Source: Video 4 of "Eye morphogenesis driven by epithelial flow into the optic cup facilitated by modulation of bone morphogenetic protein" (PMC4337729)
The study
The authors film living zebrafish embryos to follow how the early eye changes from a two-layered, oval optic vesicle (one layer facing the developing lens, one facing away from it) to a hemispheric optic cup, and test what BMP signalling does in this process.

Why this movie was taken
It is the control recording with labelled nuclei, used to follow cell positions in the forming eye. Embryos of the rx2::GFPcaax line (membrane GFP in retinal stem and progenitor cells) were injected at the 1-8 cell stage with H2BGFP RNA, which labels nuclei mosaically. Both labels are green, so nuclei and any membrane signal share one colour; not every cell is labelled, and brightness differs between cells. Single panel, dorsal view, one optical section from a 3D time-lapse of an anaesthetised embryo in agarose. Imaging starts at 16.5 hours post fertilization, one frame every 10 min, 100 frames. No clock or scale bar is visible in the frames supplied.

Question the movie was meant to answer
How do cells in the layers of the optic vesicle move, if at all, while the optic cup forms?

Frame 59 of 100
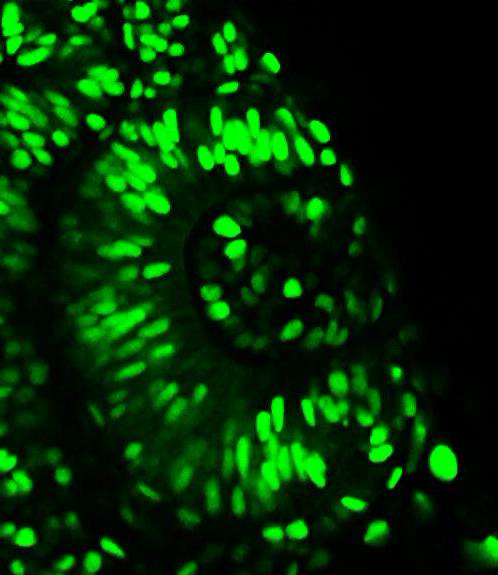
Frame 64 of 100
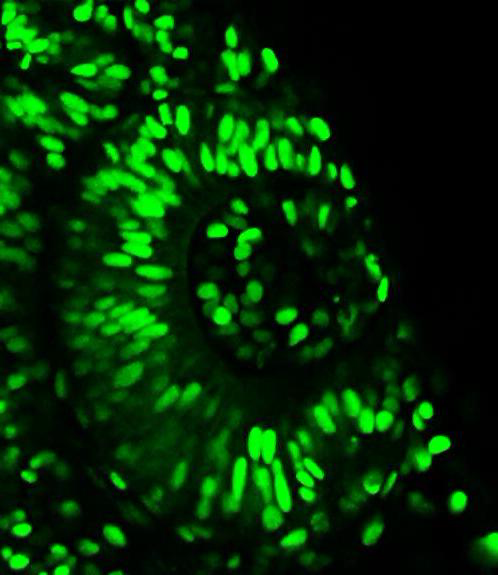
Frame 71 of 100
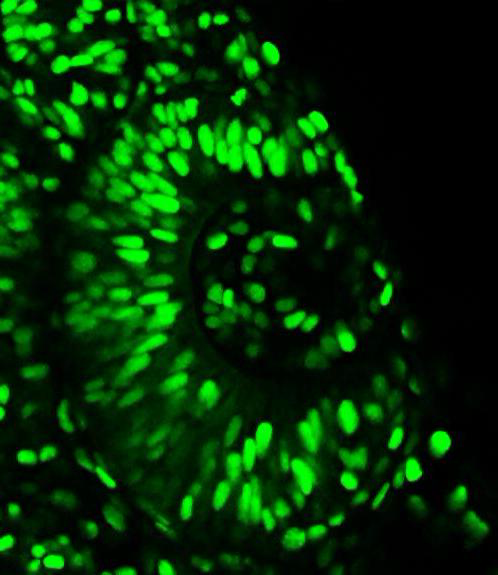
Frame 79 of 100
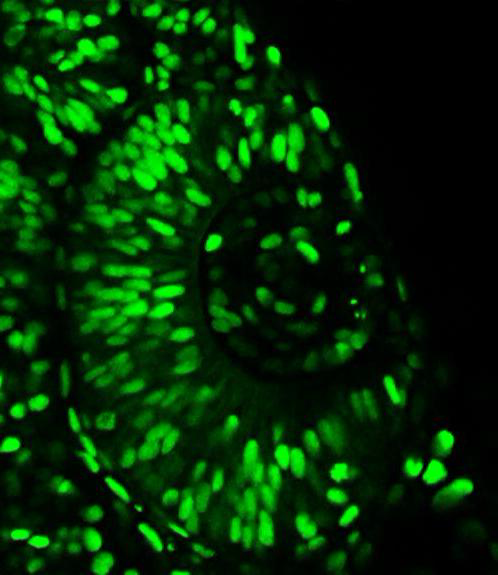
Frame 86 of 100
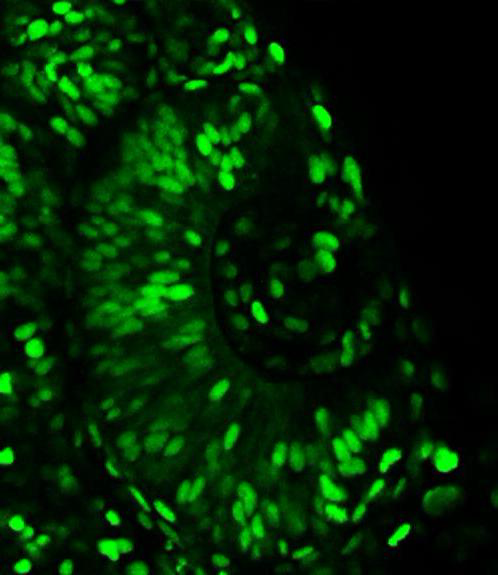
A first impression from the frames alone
Late cells climb the rim quickly and then halt at the margin. Seen: narrow, upright nuclei move along the outer edge of the rim toward the surface by more than two nuclear lengths in about an hour, then stop at the lip beside the lens. Earlier arrivals moved on into the cup. Established: the retinal margin later houses the ciliary marginal zone stem cells. Inference: arrival order could help set fate, with the last cells in becoming the marginal stem-cell domain. These narrow nuclei could instead be leading pigment-epithelium or mesenchymal cells.

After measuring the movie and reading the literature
Last cells into the eye cup form its margin
In one forming zebrafish eye, two late cells slide up the outer edge of the back rim in about an hour and then slow down at the lip beside the lens, a behaviour that the paper itself tracks and links to the retina's future stem-cell zone.

What cannot be tested here comes first: there is no fate marker, no later stage, and no second control embryo in which these nuclei can be resolved. Everything below concerns two nuclei in one eye, plus five tracks drawn by the authors on the same recording.

The zebrafish optic cup grows partly because cells from the layer facing away from the lens travel around the rim and join the retina. The first reader noticed narrow nuclei climbing the outer edge of the posterior rim late in this process and stopping at the lip beside the lens, and proposed that the last cells in become the marginal stem-cell zone.

The movement is real. Both nuclei I could follow climbed: one by 51 px in an hour, about two of its lengths, the other by 49 px in 50 minutes. A neighbouring surface nucleus moved under 8 px, the lens under 3 px vertically, and no frames are repeated or spliced. A third, very thin outer nucleus stayed put. My tracks needed seeding by eye, the automatic ones failed, and a swap of identity at frames 70-71 is possible.

The stop is really a slowing. Both nuclei leave this section after about frame 80. In the authors' projection, five tracks are visible at this rim: the last two to arrive end at the lip, the three earlier ones turn past it into the cup. Afterwards the two late ones still creep, one outward and one inward. My two nuclei follow the same route at the same time, but their one-to-one match with those tracks is weak.

They are probably retinal rim cells, about 80%, because they join the upright row at the lip while flatter nuclei stay outside. Leading pigment-epithelium cells remain the main rival.

The finding is the source paper's own conclusion: 'the last cells flowing into the optic cup will eventually constitute the CMZ', with the suggestion that they stay stem cells because they meet the inductive signal latest. Figures 2B and 3B,D draw it. One count speaks against a simple arrival rule: all five tracked cells, early and late, are labelled presumptive marginal zone and were chosen by end point. Later work shows that rim cells migrate actively and that pigment epithelium flattens alongside.

Seen: a quick climb and slowing by two nuclei. Inferred: retinal identity. Untested: that arrival time decides fate. Low interest.

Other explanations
1. Leading RPE cells: for, narrow, on the outer face, and the Video 3 arrows place the neuroretina-RPE border near by in the late frames. Against, A and B join the upright row at the lip while thinner flat nuclei remain outside. About 13%; only a marker would decide.
2. Periocular mesenchyme or surface cells: for, bright loose cells lie just outside. Against, those stay near (412,468) and (440,442) while A and B travel within the rim contour. About 7%.
3. Stage drift or growth: under 8 px against 51 px. Rejected as the main cause.
4. Different cells entering one optical section: possible at frames 70-71. The authors' 3D tracks show the same behaviour, so this could affect A's path but not the behaviour as a whole.

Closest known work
PMC4337729 (source, opened in full): same recording, same movement, same hypothesis; left as new only a per-frame speed and drift check. PMC5380436 (Sidhaye and Norden 2017, passages opened): rim cells migrate actively and collectively into the retina, with measured speeds; the passages retrieved do not deal with the CMZ. PMC8530511 (RPE stretching, passages opened): RPE flattens outside, and a bhlhe40 reporter appears in the posterior CMZ at 20-22 hpf; photoconversion maps RPE origin, not CMZ arrival order. PMC4852496 (CMZ clonal and time-lapse analysis, abstract only): stem cells at the extreme periphery of the CMZ, later stages.

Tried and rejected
Automatic segmentation tracking (merged A with its neighbour, lost B). Exact nucleus-to-track matching with Video 5 (patchy; dots are averaged over three time points and hidden behind nuclei). Drift and splice checks found no artefact large enough. Independent repetition in Videos 1 and 2 was not resolvable. Three literature searches returned no separate arrival-order test.

